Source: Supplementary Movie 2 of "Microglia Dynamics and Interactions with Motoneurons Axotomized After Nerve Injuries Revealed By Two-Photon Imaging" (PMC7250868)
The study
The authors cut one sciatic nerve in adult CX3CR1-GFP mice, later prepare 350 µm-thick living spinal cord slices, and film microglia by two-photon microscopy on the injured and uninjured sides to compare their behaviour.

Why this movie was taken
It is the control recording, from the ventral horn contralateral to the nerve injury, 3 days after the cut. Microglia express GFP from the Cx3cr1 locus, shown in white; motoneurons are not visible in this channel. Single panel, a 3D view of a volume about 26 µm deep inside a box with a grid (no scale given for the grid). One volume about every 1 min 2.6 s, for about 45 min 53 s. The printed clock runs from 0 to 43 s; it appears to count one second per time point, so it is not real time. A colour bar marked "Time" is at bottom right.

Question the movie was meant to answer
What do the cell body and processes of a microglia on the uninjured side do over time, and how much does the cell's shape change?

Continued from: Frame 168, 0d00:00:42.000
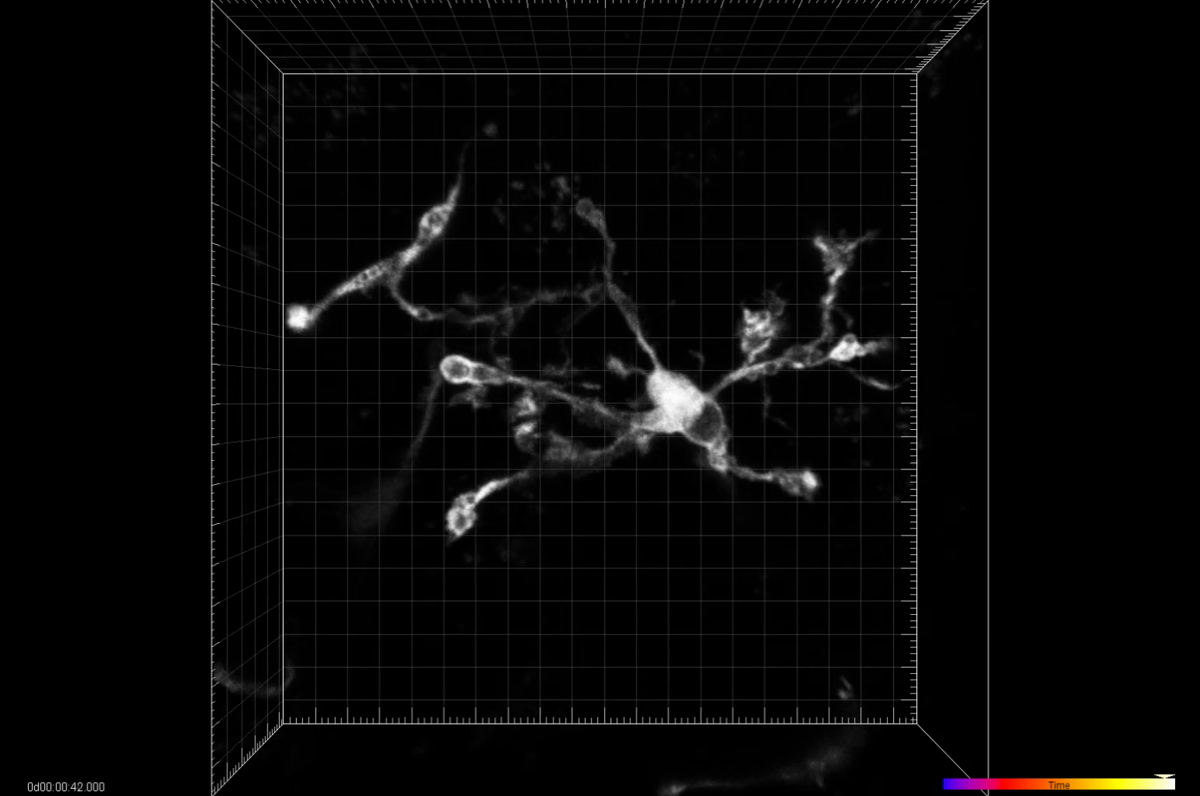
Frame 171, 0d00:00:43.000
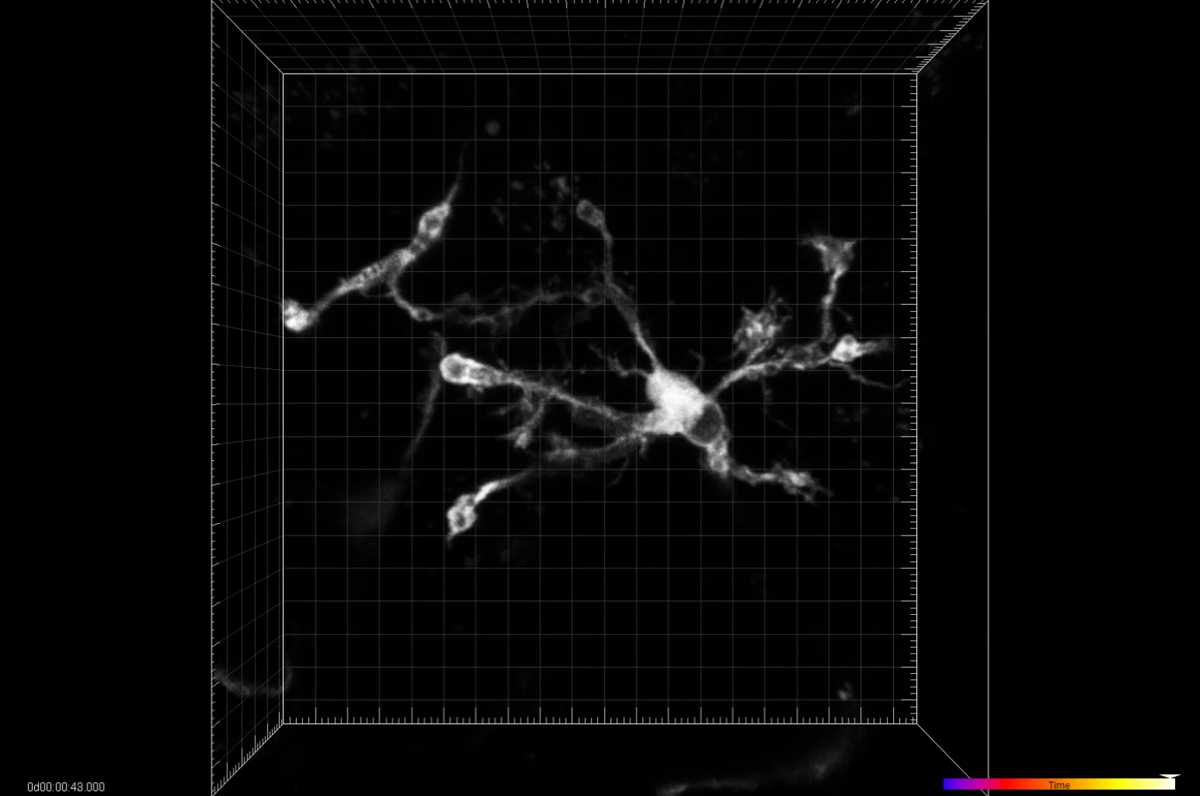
In the last minute, the microglia trades several broad, ruffled endings for fine, finger-like ones while its soma stays fixed. Below the soma, the dense head just built breaks up and thin filaments splay beyond it. The stubby process left of the soma becomes a branched set of filopodia, and the stalked ruffle on the right opens into spikes. The folded ruffle below the mid-left process resolves into fingers on a thin stalk attached to that process. This probably reflects actin shifting from branched, sheet-forming networks to bundles, although GFP does not report actin. With no frame afterwards, the frayed head could be probing or starting another collapse.

The far upper-left tip advances slightly as its knob gains GFP-poor spots, while the upper-right ending loses its outer arm. The sharply rimmed dark compartment persists in the soma and still fits a vacuole at least as well as a nucleus.

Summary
Microglia survey their surroundings with processes that probably extend by actin assembly and withdraw by disassembly or contraction. GFP fills this cell and reports its shape, not actin or signalling. Over about 46 minutes, it keeps its soma and most main branches while its endings change within minutes. Below the soma, one of two neighbouring processes reaches out at about 9, 12 and 22 minutes, collapses after each advance, stays short from about 27 minutes, then regrows and frays in the last few minutes; its ruffled neighbour loses its dense head within the first four minutes and is later largely lost. The lower-left branch draws in its outer end, most clearly between 26 and 39 minutes. The upper-right ending changes from a hollow hook to a club and then a forked tip, and a stalked ruffle on the right, present throughout, opens into spikes at the end. The far upper-left tip retreats by 39 minutes, then advances again. Bulbs form, bead and merge, so many look like transient swellings, but a few keep GFP-poor centres for many minutes and could hold vacuoles or phagosomes. Neither migration nor definite engulfment is visible.

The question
On the uninjured side, this microglia's soma stays compact and anchored; its slight displacement is shared by surrounding debris, fitting tissue drift. Its processes repeatedly extend, retract, swell and fray, so peripheral shape changes considerably while the branching plan largely survives. The reach of the most active process varies nearly threefold. Clock 0 and 43 show the net change: a shorter lower-left branch, one main process below the soma instead of two, and remodelled upper-right endings. Clock 9, 25 and 37 show the turnover between them. The movie answers the question clearly in description but only partly in amount, because the grid has no scale and only one cell is followed. A neighbouring cell fades by more than nine tenths while the soma stays bright, so the tissue probably also drifts in depth; the blurred endings at the upper right, lower left and below the soma may therefore have left the imaged volume rather than withdrawn completely. The movie cannot separate normal surveying from slicing effects or show a difference from the injured side.

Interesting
1. One process below the soma repeatedly regrows along nearly the same line. A local cue or permissive path could guide it; the repetition is clear, the cause is a guess. In brain slices, P2Y12 is needed for growth toward ATP but not for baseline surveying (PMC5783715), so tracking this tip in 3D with labelled motoneurons and synapses, with and without P2Y12 blockade, would test for a purinergic cue.

2. The mid-left bulb outlasts most others, keeps a GFP-poor centre that becomes more distinct, and stays beside a faint strand that runs away from it throughout. This could be a stable contact with another cell or a deeper branch of the same one; I am moderately sure they stay close, but not that they touch. Rotating the volume, multicolour microglial labelling and electron microscopy could decide.

3. A sharply rimmed, GFP-poor compartment persists in the soma. It could be a large vacuole, perhaps phagocytic, or the nucleus. Its persistence is clear, its identity uncertain; in the authors' recording of activated microglia, where they describe large phagosomes in one cell, similar rimmed compartments adjoin cell bodies. A live nuclear dye with a lysosomal dye, followed by CD68 staining, would distinguish them.

